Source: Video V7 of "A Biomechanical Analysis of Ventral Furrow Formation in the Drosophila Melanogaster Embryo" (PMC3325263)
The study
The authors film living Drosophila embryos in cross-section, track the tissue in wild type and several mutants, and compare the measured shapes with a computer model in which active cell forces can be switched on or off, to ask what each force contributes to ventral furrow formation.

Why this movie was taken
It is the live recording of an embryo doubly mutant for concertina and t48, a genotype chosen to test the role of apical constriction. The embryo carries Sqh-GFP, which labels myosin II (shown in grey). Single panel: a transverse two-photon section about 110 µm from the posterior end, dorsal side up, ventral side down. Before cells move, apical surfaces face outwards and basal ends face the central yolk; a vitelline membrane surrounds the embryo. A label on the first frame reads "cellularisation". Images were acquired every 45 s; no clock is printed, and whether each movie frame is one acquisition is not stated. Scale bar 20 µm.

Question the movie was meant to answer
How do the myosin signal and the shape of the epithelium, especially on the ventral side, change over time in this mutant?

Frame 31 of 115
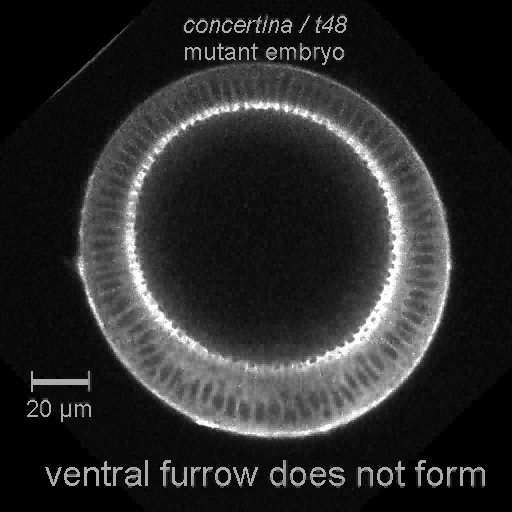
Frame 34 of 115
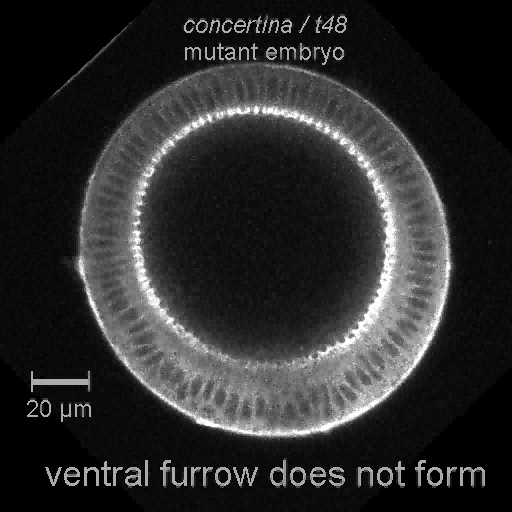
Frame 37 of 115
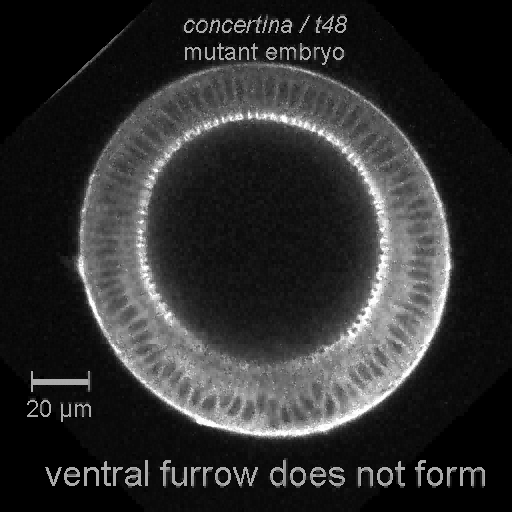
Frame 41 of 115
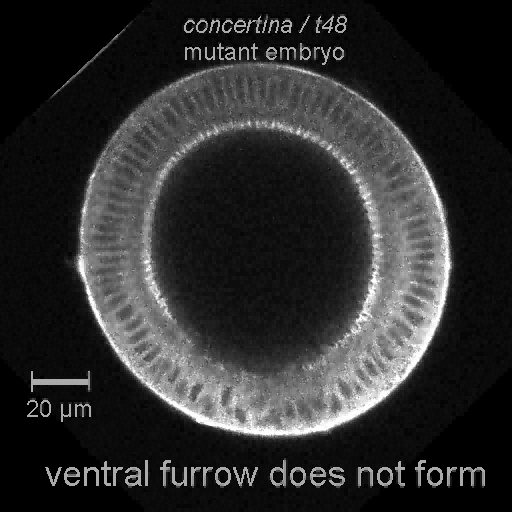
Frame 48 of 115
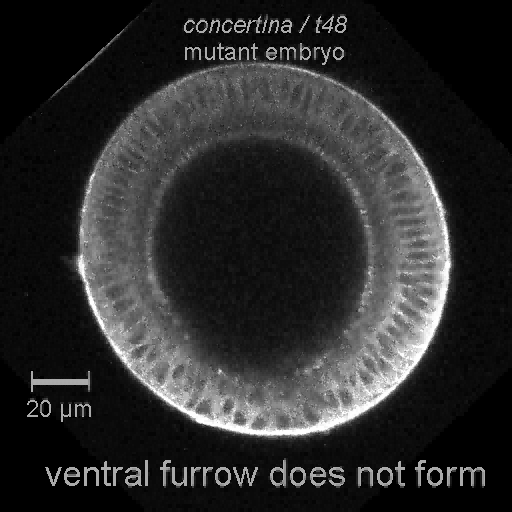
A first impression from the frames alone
Ventral cells shorten without apical constriction while the rest of the epithelium grows taller. The frames show the ventral basal boundary retreating by about 5–6 µm from its peak while dorsal and lateral fronts still advance, so the yolk outline becomes egg-shaped with its narrow end ventral. No ventral furrow or flattening accompanies it. In wild type, mesoderm shortening follows constriction and is often treated as a coupled later step. Here it starts as basal myosin disappears, so it may be passive yielding of softened bases to yolk displaced by dorsal and lateral ingression, or an active shortening programme independent of apical constriction. This would bear directly on which forces the computer model needs.

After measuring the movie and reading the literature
Fly mesoderm thins without apical constriction
In one filmed fly embryo whose belly cells cannot pinch their outer ends, the belly cell layer became thinner, and near its midline wider, while the sides and back were still growing taller; the original paper had already measured and plotted this thinning.

What cannot be tested here comes first: there is no membrane marker, tension measurement or 3D volume, and only one live embryo of this genotype. Single-cell shape and cause are therefore inference.

In this embryo (1 of 1), which lacks apical constriction, the ventral epithelium grows with cellularisation, stops, then thins. At the midline it rose to 25.6 µm at frame 34 and fell to 18-20 µm by frames 45-47, while dorsal, left and right epithelium gained height. Two gradient detectors and three of three thresholds agree, and kymographs show a tissue edge moving outward only ventrally. No indentation accompanies it. The size after frame 46 is uncertain because the ventral edge blurs. Thinning before furrowing was seen in 0 of 3 other live genotypes, whose ventral sides thicken.

The ventral basal myosin ring faded first, almost gone by frame 35 while the rest was bright. In 12 of 12 tracking settings, tissue starting within 10° of the midline widened, by 22%, as its height fell 22%. The flanks move away from the midline, opposite to early wild type and arm. So midline cells probably become short and wide.

Several measurements speak against a simple version. Wider sectors lost 4-8% of their area; widening began slightly while height still rose; later narrowing restored little height. The area match holds only near the midline, and leakage into yolk or flow through the plane may contribute.

Displaced yolk is not sufficient: yolk area in the section shrinks throughout, and ventral loss equals about a fifth of the ectodermal gain. Whether neighbours stretch the ventral cells or these shorten actively cannot be told from shape; I put stretch at 0.5.

The finding is in the source paper. Its text names mesodermal 'radial thinning'; Fig. 6d plots it for three embryos, more weakly than in this movie; Fig. 6a shows the yolk shape; Fig. S2d plots most mesodermal traces falling as ectoderm rises; Fig. S1d plots yolk area. The model runs this genotype with apical constriction off and mesodermal radial and ectodermal forces on, and the authors state that observation cannot separate active from passive shortening.

Related work shows ectoderm still thickening early in gastrulation and ectoderm moving without a furrow. What remains is a small addition, midline widening after basal myosin loss, in one embryo and one plane. I score it low.

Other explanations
1. Active mesodermal radial shortening independent of apical constriction, as in the source model (apical force zero; mesodermal radial, ectodermal basal and ectodermal radial forces on; Fig. 6c). Fits direction and widening. The authors say observation alone cannot separate active from passive. About 0.3.
2. Displaced yolk pushing ventral bases back. Not sufficient alone: yolk area falls throughout, here and in Fig. S1d, and ventral loss equals only about 22% of the ectodermal gain. Yolk pressure was not measured. About 0.15 as main cause.
3. Artefact of fading basal label. Against: a tissue/yolk edge retreats after the ring has gone, and nuclei spread independently. May inflate amplitude after frame 46. About 0.07 as full explanation.
4. Bases not sealed, so cytoplasm drains into yolk. Constant ±10° area argues against it there; the 4-8% area loss in wider sectors leaves room. Needs a membrane marker. About 0.15 as contributor.
5. Flow along the body axis through the fixed plane. Could also explain the area loss in wider sectors; untested. About 0.15 as contributor.

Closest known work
Nearest: PMC3325263 (source, opened): same genotype and movie; reports the thinning, plots the opposite ectodermal rise, models it with active radial force. What is left as new: only the tracked midline widening and its order after basal myosin loss, in one embryo.
PMC8896829 (Guo et al. 2022, opened in parts): Rho1 inhibition during constriction lets cells recover columnar shape with reduced length; ectoderm thickens for the first 10 min, then shortens, also in snail mutants. Same: shortening without ongoing constriction, late ectodermal growth. Differs: those cells had already constricted, and ectoderm moves ventrally.
PMC4846315 (Rauzi et al. 2015, opened in passages): snail twist mutants do not furrow, yet lateral tissue moves ventrally from 6 min. Differs: flanks here first move away from the ventral midline.
Not opened, search openings only: PMC6276876 (basal myosin loss needed for cell shape change), PMC6609679 (apico-basal force at EMT onset), PMC9081377 (lateral ectoderm role).

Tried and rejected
Yolk displacement as sole cause: yolk area falls throughout. Pure label fading: kymographs and nuclear spreading argue against it. Area conservation across the whole mesoderm: rejected by my own measurement, it holds only at ±10°. The edge detector fails on the blurred ventral base after furrowing begins in wt, bnt and arm, and at the dorsal side of bnt (values of 12-20 µm), so only pre-furrow ventral values were used; those movies were scaled with the main movie's pixel size, so their µm values are approximate. Recovery of height after frame 50 was not pursued because the edge is too blurred.

